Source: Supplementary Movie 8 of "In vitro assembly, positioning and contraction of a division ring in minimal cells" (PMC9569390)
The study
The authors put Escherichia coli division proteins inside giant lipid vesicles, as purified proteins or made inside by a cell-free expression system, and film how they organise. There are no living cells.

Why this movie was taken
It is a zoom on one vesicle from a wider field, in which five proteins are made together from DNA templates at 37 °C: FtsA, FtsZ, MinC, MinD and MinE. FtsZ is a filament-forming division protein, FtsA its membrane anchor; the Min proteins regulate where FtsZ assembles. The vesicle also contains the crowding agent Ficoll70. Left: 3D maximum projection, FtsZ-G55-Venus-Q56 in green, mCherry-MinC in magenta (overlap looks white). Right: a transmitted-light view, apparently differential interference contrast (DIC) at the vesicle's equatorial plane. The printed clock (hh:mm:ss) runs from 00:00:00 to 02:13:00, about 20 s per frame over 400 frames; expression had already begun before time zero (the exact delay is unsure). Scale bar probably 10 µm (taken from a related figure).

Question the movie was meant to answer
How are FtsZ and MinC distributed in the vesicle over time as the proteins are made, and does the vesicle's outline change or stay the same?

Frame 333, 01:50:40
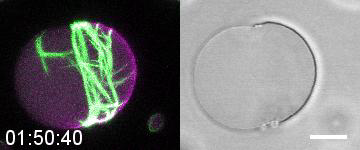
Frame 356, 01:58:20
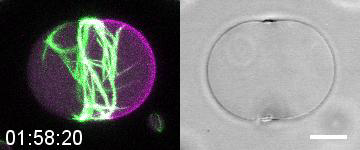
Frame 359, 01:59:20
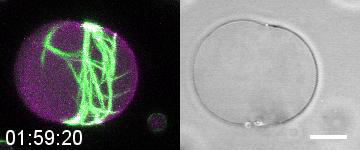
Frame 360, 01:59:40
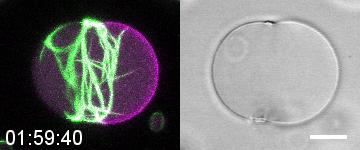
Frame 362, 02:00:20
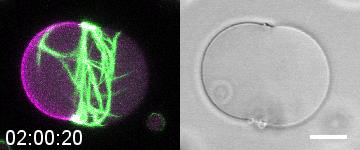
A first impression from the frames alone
The vesicle body shuttles back and forth while the FtsZ band stays fixed in the lab frame, suggesting an anchored band. Seen: between 02:01:20 and 02:01:40 both outer edges shift the same way by roughly 5 µm, while the band and the external satellite barely move. The centre of the outline is therefore translating, not only one lobe filling from the other. Inference: in a free vesicle with only internal forces, the band would be expected to move relative to a nearly fixed body. A fixed band and a moving body imply that the band region is held, perhaps by adhesion to the glass or by the dark lipid patch that stays near its lower end. If so, the oscillator is doing reciprocal, locomotion-like work against an anchor.

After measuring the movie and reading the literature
Vesicle body shuttles around a stationary FtsZ band
In the one artificial vesicle that does this, the outline swings about 8 to 9 micrometres from side to side with the Min protein cycle while the brightest strands of its FtsZ waist band stay almost still; why they stay still, perhaps contact with the glass, was not tested.

Adhesion or anchoring could not be tested: no z-series over time, no interference reflection, no trapped vesicle. What follows concerns one vesicle, with no independent repeat.

A giant vesicle making FtsA, FtsZ and the Min proteins gathers its FtsZ into a waist band and then begins to swing. The first reader saw the body move while the band did not. That is confirmed. From frame 230 to the end the body jumped more than 2 um in 133 frame intervals, and in 123 of them the bright strands shifted half a micrometre or less. Late in the movie the outline centre ranges over about 9 um. DIC agrees (r = 0.97), and the neighbours in the uncropped movie are still. A simulated band moving with the body would have been detected. The band is not perfectly fixed: its median recoils a little against the body in 56 of 80 large late steps, dimmer strands swing the opposite way, and before condensation its top end swung.

Translation and lobe filling were offered as alternatives, but both edges shifting past a still waist is both at once. The volume share left of the band swings between about 0.36 and 0.68, a 2D estimate.

Is the band held? Partly supported. The still strands and the swinging T-loop lie on opposite depth sides, and the T-loop side is dimmer, so the still strands are probably the ones at the coverslip. With about 12 degrees of apparent tilt, this fits rocking over a contact, through weak adhesion or plain friction. The glass was BSA-passivated. The lipid spot is disfavoured: the band turned about the vesicle centre and the lower end moved 15 px; unanchored yaw would look alike. Locomotion-like work was not shown.

Other vesicles do not do this: none of 11 usable neighbours, and the two in Movie 4 move 0.2-0.4 um. They differ in size, constriction and oscillation, so no single cause is isolated.

The source paper already says this vesicle 'slightly moves back and forth' with the Min oscillation, and its authors attribute that to Min attachment and detachment. Fig. 4 and Supplementary Figs 7 and 8 show no displacement. Min-driven deformation that pushes a neighbour is known. What remains new is the stationary waist and its numbers: a modest addition.

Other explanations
(1) Weight plus lubrication friction at the bottom pole without adhesion (about 30%, included in the 55%). For: BSA-passivated glass, Ficoll-filled vesicles; free in-plane turning. Against: nothing decisive; not separable from weak adhesion.
(2) Anchor at the lipid patch or satellite (about 5%). For: a dark patch lies near the lower end. Against: lower band end moved 15 px while mid-band did not.
(3) Mainly rigid rocking or rolling with little lobe exchange (about 15%). For: about 12 degrees of apparent tilt, near and far strands behaving differently. Against: both DIC edges shift together at constant width while the band ends do not follow the body; the volume split is a 2D estimate, so this is not excluded.
(4) Free vesicle: true 3D centre stays put, or the band is held by FtsZ/Min patterning and hydrodynamics with no surface contact (about 20%). For: small systematic recoil, 56 of 80 late large steps; DIC edges go in and out of focus. Against: projected centre moves about 9 um in two channels and the recoil is under a tenth of it (slope -0.06 to -0.09).
(5) Stage drift, crop or registration artefact (<1%). Against: neighbours still.
(6) Min oscillation alone is enough. Against: 3 smaller vesicles with Min patterns hardly move (1 in Movie 7, 2 in Movie 4); size and constriction differ too, so this is not a clean control.

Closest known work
Nearest: PMC9569390 (source, opened): same vesicle, Min-synchronous back-and-forth motion and a proposed cause; what is left as new is only the stationary band and the numbers.
PMC6823393 Godino 2019 (opened): Min oscillations inside liposomes deform them periodically and can displace or expel an attached neighbour; tethered liposomes, no FtsZ band inside, no shuttling about a fixed waist described in the passages read.
PMC7986748 Fu 2021 (passages): Min oscillations do mechanical work on flat vesicles, with adhesion frustrating relaxation; proteins not in a banded vesicle.
PMC11607352 (passages): MinDE with actomyosin bands in vesicles, furrows and blebs; shuttling about a fixed ring not seen in the passages read.
Litschel 2018 and Christ 2021: cited by the authors, not opened. A 2023 Fu et al. study of Min-driven liposome motion is recalled only; not found in checks, so it remains an unchecked lead that could reduce novelty.

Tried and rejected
Stage or crop drift: rejected. Threshold effect: rejected with DIC. Fixed-window bias of strand tracking: tested with a simulated moving band; slope 0.49, SD 5.1 against the observed 0.02 and 0.87, so bias is real but cannot explain the stillness. Lower-end spot as anchor: disfavoured. DIC neck and smudge tracking: too noisy (SD 8-15 px) and top neck even gave slope -0.36 on the body; not relied on. MinC phase: fixed zones gave 0.76 but are confounded; pole-following zones give 0.38 at zero lag, 0.75 with the body one frame later and -0.85 one frame earlier; 20 s sampling, so no cause-effect order claimed. Early-window antiphase (-0.3) not claimed because the pattern was reorganising; frame-to-frame slopes were weak. Top-end disparity in Movie 9 was inconsistent (-5, -11 px) and T-loop match at +8 degrees was poor (0.43), though good at -8 (0.92).

